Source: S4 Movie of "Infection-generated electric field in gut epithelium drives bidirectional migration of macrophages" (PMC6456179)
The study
The authors measure electric fields in the mouse cecum and apply similar fields to primary mouse macrophages in culture, to test whether and how the cells' migration responds (galvanotaxis) and what role charged sugars on the cell surface play.

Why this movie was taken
It tests the role of surface sialic acids, which are negatively charged. Bone marrow-derived macrophages from C57BL/6 mice, not challenged with bacteria, are filmed in phase contrast with no fluorescent marker. Left panel: cells incubated beforehand with 100 mU/ml Vibrio cholerae neuraminidase, an enzyme that cleaves terminal sialic acids, for 30 min, then washed. Right panel: control cells monitored in parallel. A field of 4 V/cm is applied to both; the label at the top marks the cathode (-) on the left and the anode (+) on the right, with the dashed arrow pointing from + to -. One frame every 5 min, clock 00:00:00 to 02:45:00 (h:min:s). Scale bar 100 µm.

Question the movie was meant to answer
Does removing surface sialic acids change how macrophages move and what shape they take in an electric field, compared with control cells?

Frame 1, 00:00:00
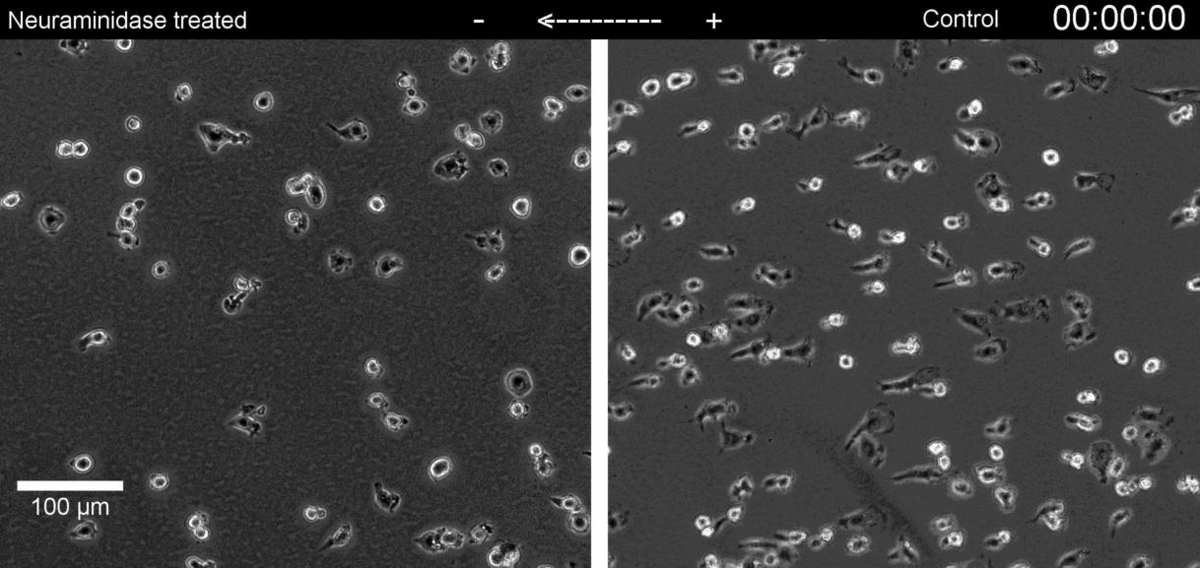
Macrophages crawl by polarising: Rac-driven actin assembly pushes out a broad lamellipodium at the front, while actomyosin contraction retracts a narrower rear. In a direct-current field, many cell types bias this polarity along the field axis. One proposed mechanism is electrophoretic redistribution of charged membrane components toward one side of the cell (PMC4761929), where they would skew signalling. Terminal sialic acids add negative charge to the cell surface, so stripping them with neuraminidase tests whether that charge helps the macrophage sense the field or orient to it.

Control macrophages already have some axial order: about four in ten are clearly elongated, mostly close to the field axis, and several carry a tapered process toward the cathode and a bright, thick cell body or broader, flattened end toward the anode. This suggests that they had already sensed a directional cue, perhaps because the field was on before the first frame, though flow during setup could also align them. A single frame cannot show which end leads.

Neuraminidase-treated macrophages cannot be judged at this moment. The lobed and tailed cells shown under this clock are a repeated image from elsewhere in the recording, so the true starting shape of the treated population is not seen. They do form a sparser layer, at roughly half the control density.

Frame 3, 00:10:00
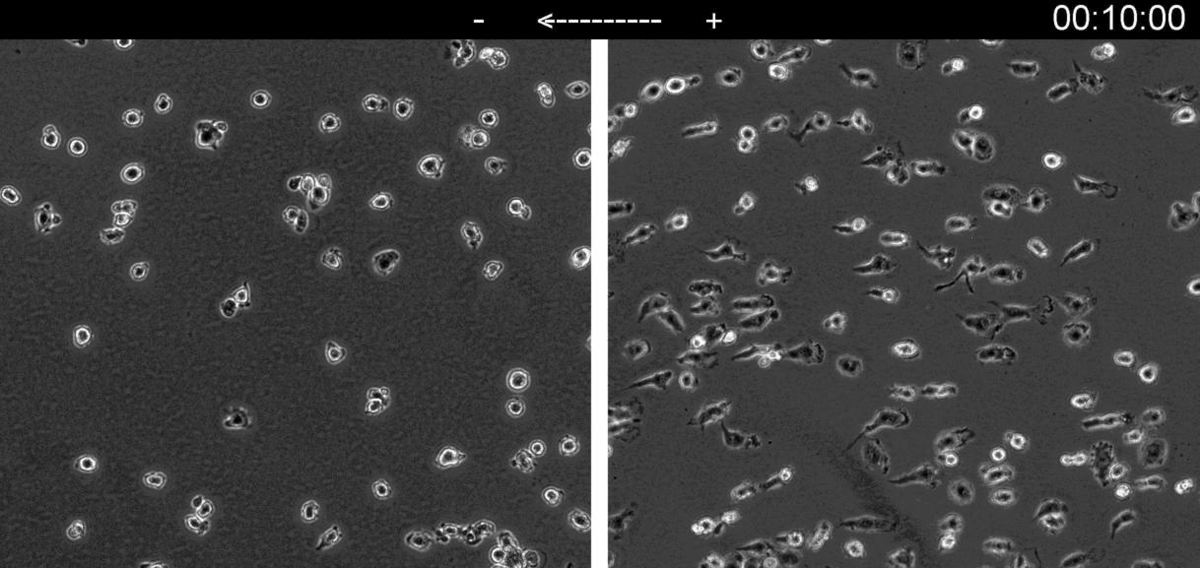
Neuraminidase-treated macrophages are mostly compact, bright-rimmed and weakly spread: in their first usable image, at 5 min, about half are nearly round, and few have any tail. The apparent collapse from lobed, tailed shapes between 0 and 5 min, with bodies jumping toward the cathode, is not a biological event, because the treated image under the zero clock is a repeat from elsewhere in the recording. Between 5 and 10 min a few begin to spread, one round cell putting out a low, ruffled skirt and another flattening into a darker disc, while most stay round. Actin-driven protrusion is therefore working in some of them. Their roundness may reflect weakened adhesion after the enzyme; in brain endothelial cells, desialylation lowered adhesion to a fibronectin-collagen IV substrate (PMC13490388), but adhesion is not measured here.

Control macrophages are attached and elongated, and by 10 min more are flattened, with fewer bright, compact bodies. Some keep thin processes toward the cathode, as expected of trailing tails, but net migration is not yet clear. Their 5 min image is an exact repeat of the first, so the change cannot be timed more closely.

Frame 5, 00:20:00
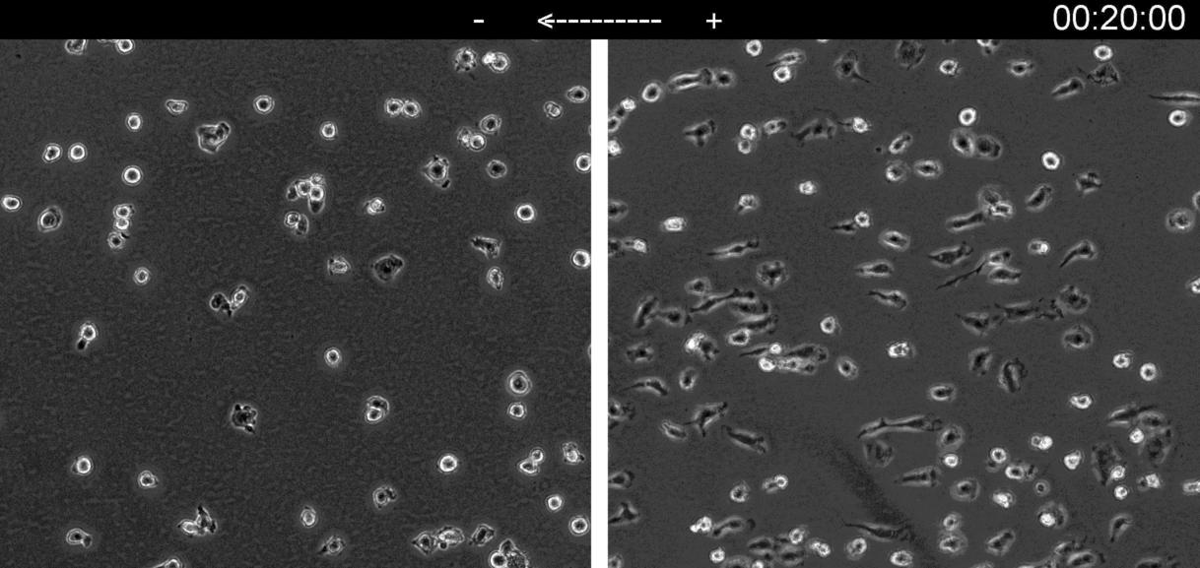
Control macrophages now show which end leads: a subset crawls toward the anode. One elongated cell pushes its broad front anodeward in both steps, by about 30 µm in all, while its thin cathode-side process shortens and then stays put, so the body stretches. That fits actin-driven protrusion outpacing rear release and supports the earlier reading of the cathodal processes as tails. Two neighbouring cells may also move anodeward, one flattening into a broad sheet, but they change so much in 5 min that their identities are uncertain. Many other controls barely move, so alignment does not guarantee migration.

Neuraminidase-treated macrophages mostly stay in place and are spreading slowly for the first time. The cell that put out a ruffled skirt at 10 min becomes lobed, and several others extend short, dark ruffles or lobes in mixed directions; one round cell grows a dark process on its cathodal side while its bright body faces the anode. About half are still nearly round. Their actin machinery evidently works. What seems weak is stable spreading and a single persistent front, perhaps through altered adhesion or field sensing, which these frames cannot separate.

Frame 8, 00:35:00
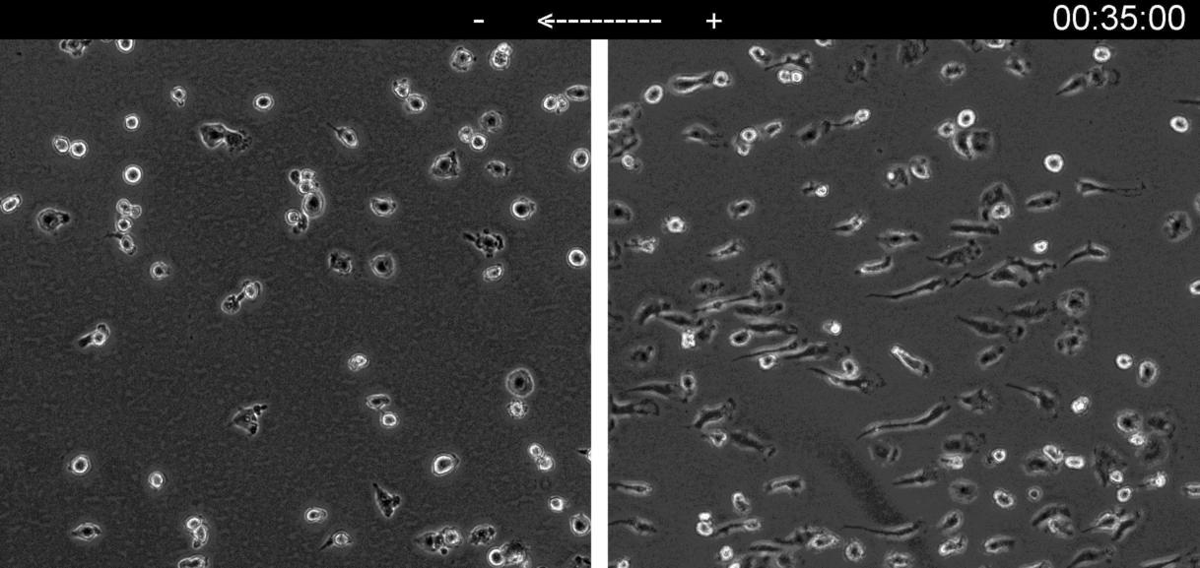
More control macrophages are now polarising along the field, and they lengthen mainly by advancing the anodal end while the cathodal end holds. One cell roughly doubles in length over 15 min as its front pushes anodeward, fastest in the first 5 min, while its thin tail tip barely shifts. Actin protrusion is probably outrunning actomyosin-driven detachment of the rear, so stretching exceeds net displacement. A compact, bright cell that stays rounded through 30 min flattens into an elongated shape within the next 5 min, its broader end toward the anode. Rounded controls can therefore polarise, though many have not.

Neuraminidase-treated macrophages continue to spread: by 35 min several are lobed or triangular or extend tapered processes, but these point in different directions. Their 30 min image repeats the one at 15 min, so these changes can only be placed between 25 and 35 min. Most cells have barely moved, yet the field still leaves a bias. Since 5 min about a quarter of them have shifted 10 µm or more toward the anode and hardly any toward the cathode, including a small compact cell that moves about one diameter between 25 and 35 min. Slow spreading, disordered polarity and short travel are the clear features; weaker adhesion and weaker field sensing both remain possible.

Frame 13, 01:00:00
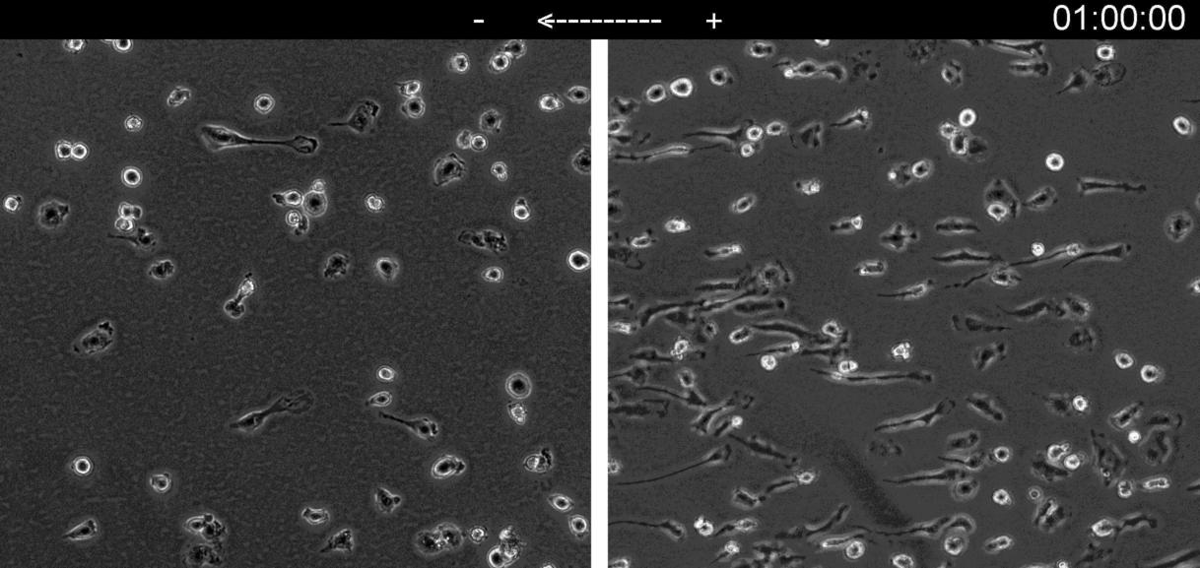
Some neuraminidase-treated macrophages now polarise toward the anode too: sialic acid removal has not abolished the directional response. One lobed cell pushes its anodal end out over 25 min, stalling near 50-55 min before a final surge, while its broad cathodal end holds, leaving a thin waist. Actin protrusion is evidently working against a rear that does not release. A triangular cell also spreads an anodal lamella, and a rounded one flattens, advances anodeward and trails a cathodal tail. Most treated cells remain compact, so the enzyme may delay or weaken polarisation, with incomplete cleavage or altered adhesion still possible.

Control macrophages keep lengthening and remain more widely aligned. One stretches from about 75 to 115 µm within the first 10 min, then slows with its tail fixed. Another advances quickly, then stops beside a rounded neighbour, perhaps blocked by contact. Several rounded controls still do not respond.

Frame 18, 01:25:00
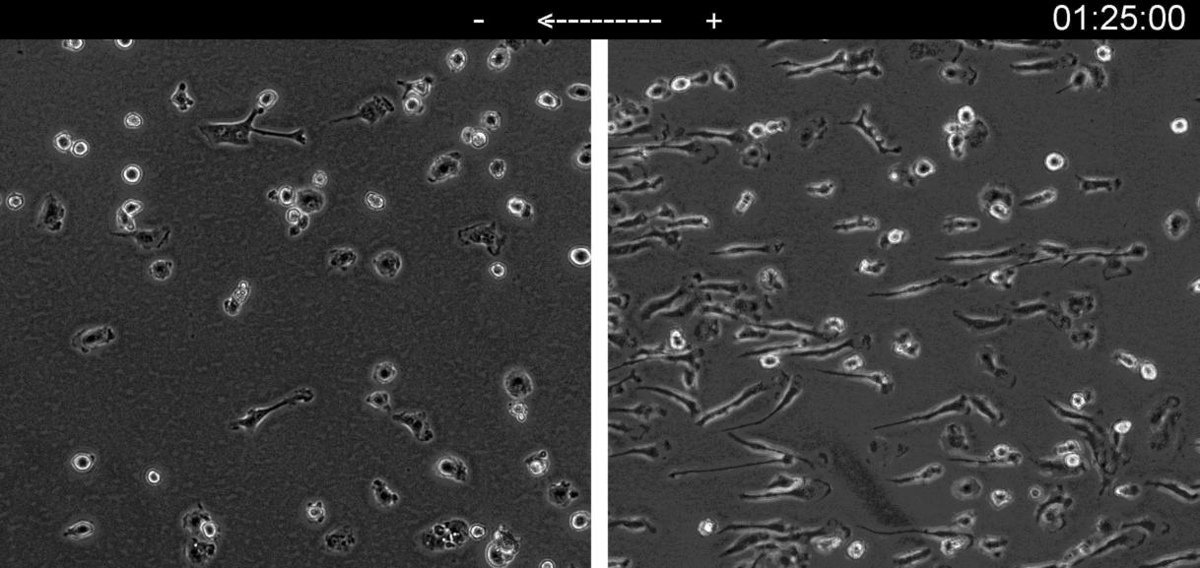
Some control macrophages now complete the crawling cycle instead of only stretching. One long-tailed cell pauses for about 5 min, then carries its body steadily anodeward; its thin cathodal tail follows, with some back-and-forth, so the whole cell is displaced. Its rear adhesions must be letting go, probably under actomyosin tension. A neighbouring cell, compact earlier, elongates and pushes its front anodeward, curving off-axis by 85 min. Polarity is reversible, though: another long control pulls its anodal end back between 75 and 80 min while its tail holds, suggesting front adhesions sometimes fail first.

Neuraminidase-treated macrophages gain little ground. In the waisted cell, the anodal end stalls and draws back slightly while its cathodal end broadens. From about 75 min it extends a side branch that meets a rounded neighbour, so a second protrusion now competes with its anodal front. One tailed cell shifts slightly anodeward, but most remain compact. The directional response persists in a few cells, but seems less common and less sustained than in controls.

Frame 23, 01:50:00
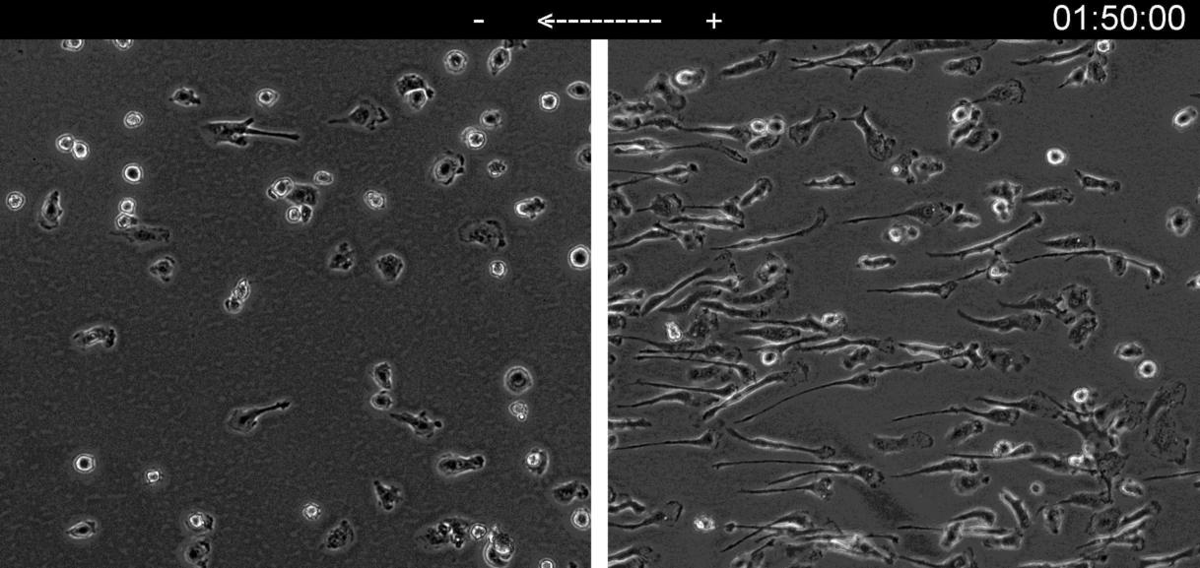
Control macrophages are recruiting more of their compact members into directed crawling. One short cell forms a broad anodal front and a cathodal tail within 5 min, then carries its body anodeward by roughly three body diameters while the tail tip stays nearly fixed and thins. Another juggles three competing processes for about 15 min, then builds a broad lamella on the most anodal one, oblique to the field, while the other two thin into short arms that persist. The field-biased front is probably drawing in more of the cell's actin machinery and membrane. Release of the rear still lags: one long cell extends its front, then bends it off-axis while its tail holds, whereas a neighbour's tail does follow.

Neuraminidase-treated macrophages fail to build on their few anodal advances. The waisted cell breaks contact with its rounded neighbour by 90 min and keeps its side branch only as a short stub, yet its anodal end narrows and does not advance. The stub still competes for membrane, so competition between protrusions may contribute to the stall without being shown to cause it. A second stretched cell draws in its thin anodal process, mainly at 105-110 min. One compact cell elongates along the axis, but most stay put. Poorly sustained fronts fit either weaker field sensing or weaker adhesion.

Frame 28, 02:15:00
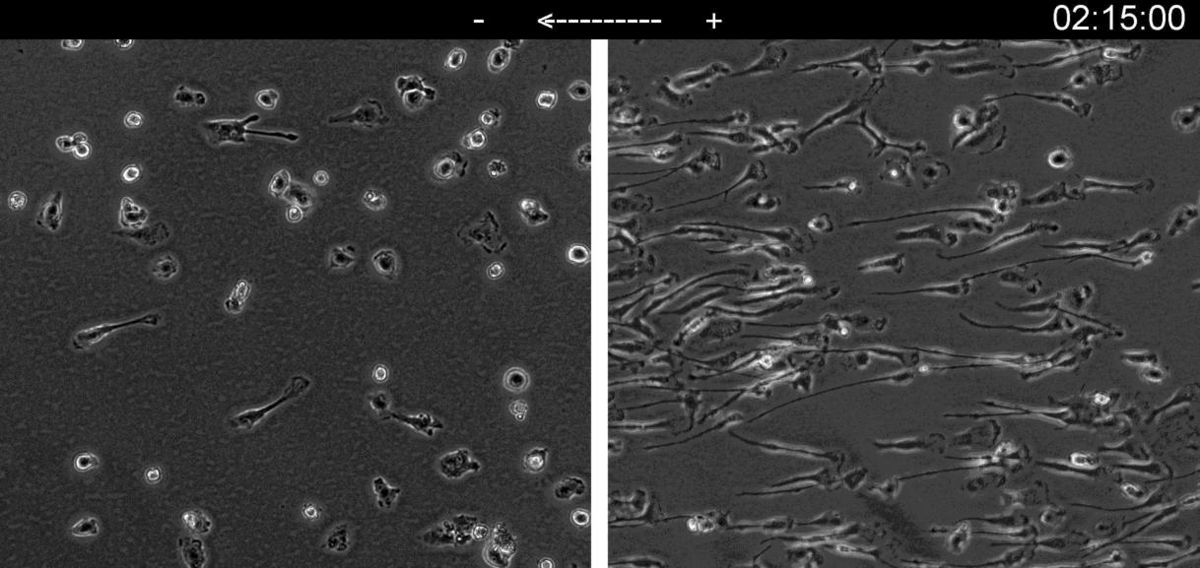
Some neuraminidase-treated macrophages can still build and hold an anodal front. The cell that had drawn in its thin process extends it again, with a spread tip, from 120 min. A formerly compact cell roughly doubles its length while its cathodal end stays put. Both stretch more than they travel, the waisted cell stays stalled with its short side branch still present, another elongated cell shortens, and most remain compact. Sialic acid loss therefore seems to make polarisation rarer and slower rather than impossible. The treated cells' sudden compactness at 115 min, undone at 120, is not a response: that image is an exact repeat of the one at 40 min.

Control macrophages keep advancing anodeward with rear release as the bottleneck. One long-tailed cell moves its body about 35 µm, fastest in the first 10 min, while its tail tip creeps less than half as far; slowing might reflect rising tension along the tail. Another stretches until its front meets a rounded neighbour. One short cell alternates between lobed and elongated forms without travelling, so controls do not all commit either.

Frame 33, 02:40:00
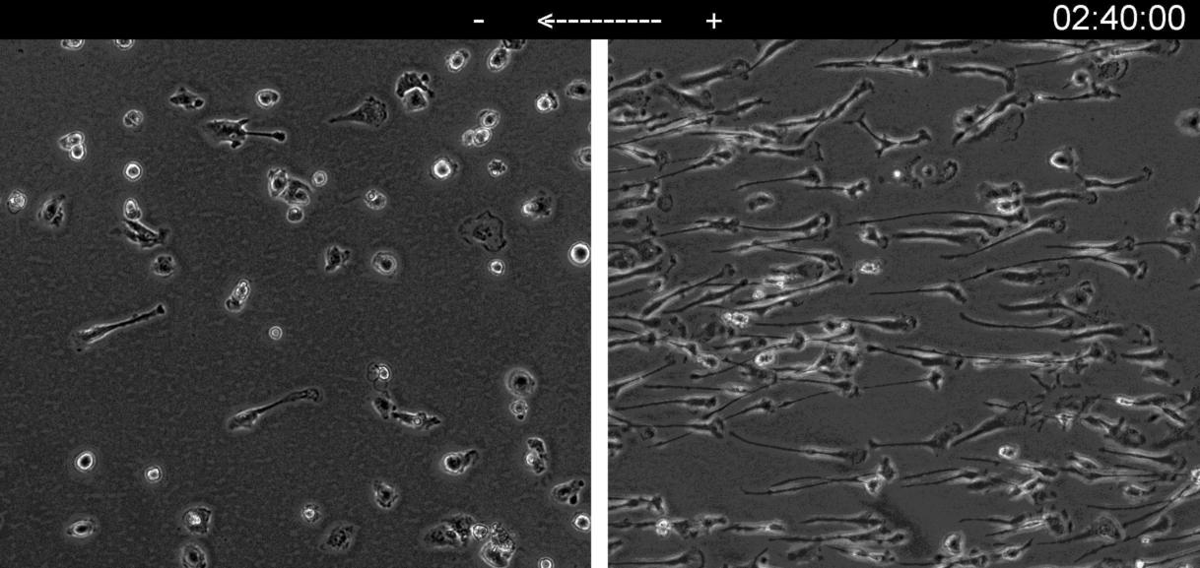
Control macrophages are now clearing the bottleneck at the rear. One very long-tailed cell carries its tail tip and its body anodeward together, each by about 25 µm, and so keeps a length of roughly 160 µm while a neighbour crawls across its tail. Another keeps its broad front and draws its tail along by about 80 µm, slightly more than its front advances, so the whole cell shifts anodeward and shortens a little. Rear adhesions are evidently letting go in these cells, probably under actomyosin tension. Commitment still varies: one short cell alternates between elongated and compact without travelling, and a branched cell keeps its competing processes.

Neuraminidase-treated macrophages refine their shape more than their position. One stretched cell swings its anodal front closer to the field axis and lengthens slightly while its rear stays put, so the directional cue still reaches it. The waisted cell shortens its anodal process, and a widely spread cell shows no clear front, so spreading alone does not produce polarity. A round cell appears in empty space at 160 min, probably drifting after detachment, which keeps weaker adhesion in play.

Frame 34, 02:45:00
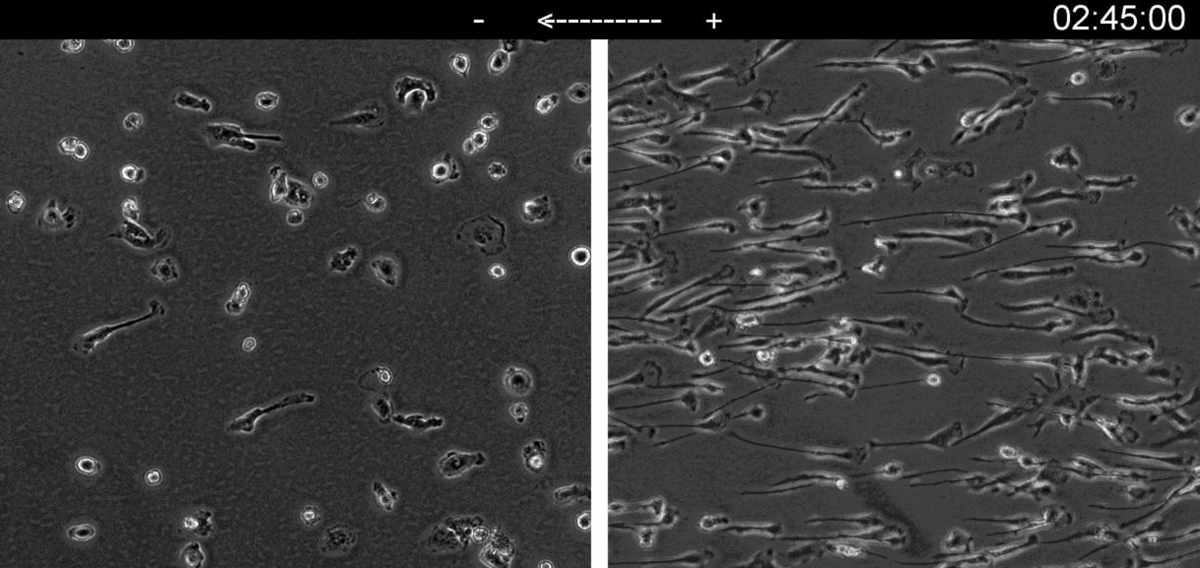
Control macrophages remain strongly aligned to the end, but individual fronts can still collapse. One long-tailed cell contracts from both ends within 5 min: its front rounds into a compact, bright body that gains no ground, while the tip of its thin cathodal tail is drawn in by about 25 µm. Actomyosin contraction has probably overcome adhesion at the front and the rear together, with the rest of the tail still taut. A nearby lobed cell also rounds up but keeps a thin cathodal process, and a long cell beside it pulls its bright anodal end back. Another long cell holds both ends still.

Neuraminidase-treated macrophages barely change. The two best-stretched cells keep their anodal orientation with little travel, and most others stay compact. The isolated round cell shifts about two diameters cathodeward without a visible front, which strengthens the idea of passive drift of a loosely attached cell.

Over the movie, sialic acid removal leaves anodal polarisation possible but much rarer and less sustained. Weaker field sensing is a plausible cause, but weaker adhesion or general motility remains an alternative.

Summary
Macrophages crawl by pushing out an actin-rich front and releasing a contractile rear; here the field biases which side becomes the front. In the first image many controls were already roughly aligned, though short. By 20 min a subset led toward the anode with thin tails toward the cathode. By 85 min many were long and narrow, and some carried their bodies forward and released their tails. Compact controls kept joining them, so by 135-165 min most were stretched along the field, some beyond 100 µm. Slow rear release often made stretching exceed travel, and individual fronts sometimes failed.

Neuraminidase-treated macrophages were mostly round in their first usable image, at 5 min, and spread slowly over the next hour. By 35 min about a quarter had shifted 10 µm or more anodeward and hardly any cathodeward, but typical displacement was only about 5 µm and grew little afterwards. By 60 min a few extended anodal processes, and by 135 min two stretched cells held anodal fronts, with little travel. Most remained compact through 165 min. Sialic acid removal was therefore associated with fewer and weaker responses, without abolishing them.

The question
Partly answered. The difference in shape and movement is clear: controls become elongated, aligned and anode-directed, whereas most treated cells stay compact and gain little ground. Frames at 85, 135 and 165 min show this best; 20 min shows it emerging. The few treated cells with anodal fronts at 135 and 165 min, and the small anodal bias of the rest, show that some directional response survives.

Starting states cannot be compared, because repeated images stand in for real ones: the treated panel at 0 and 115 min copies 40 min, and 30 min copies 15 min; the control panel is identical at 0 and 5 min. The apparent early rounding of treated cells is a product of this. The cause of the difference is not settled either: there is no field-off or heat-inactivated enzyme control here, so reduced field sensing, adhesion or general motility could each contribute. Lower density alone is an unlikely cause, since untreated macrophages at pH 7.4 in another movie of the study (S5), sparser than these treated cells, still stretched toward the anode.

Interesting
First, control tails lag behind front advance, then sometimes shorten abruptly (160-165 min). Rear adhesion release probably limits migration. I am confident of the stretching, less of the cause. Imaging paxillin or integrins while inhibiting ROCK or myosin II would test it.

Second, a few treated macrophages polarise late. They could have escaped complete cleavage, restored some sialic acid, or use a sialic-acid-independent sensor. The responders are clear but few, and these explanations are guesses. Sialic-acid-binding lectin staining of tracked cells, with field reversal, could separate them.

Third, treated cells were slow to spread as well as slow to orient. Desialylation lowered adhesion of brain endothelial cells to a fibronectin-collagen IV substrate (PMC13490388), so a weaker grip might make anodal fronts slip. Confidence is low, since adhesion is not measured here. Comparing treated and control spreading without a field, and on a more adhesive coating with one, would show whether restoring grip restores galvanotaxis.

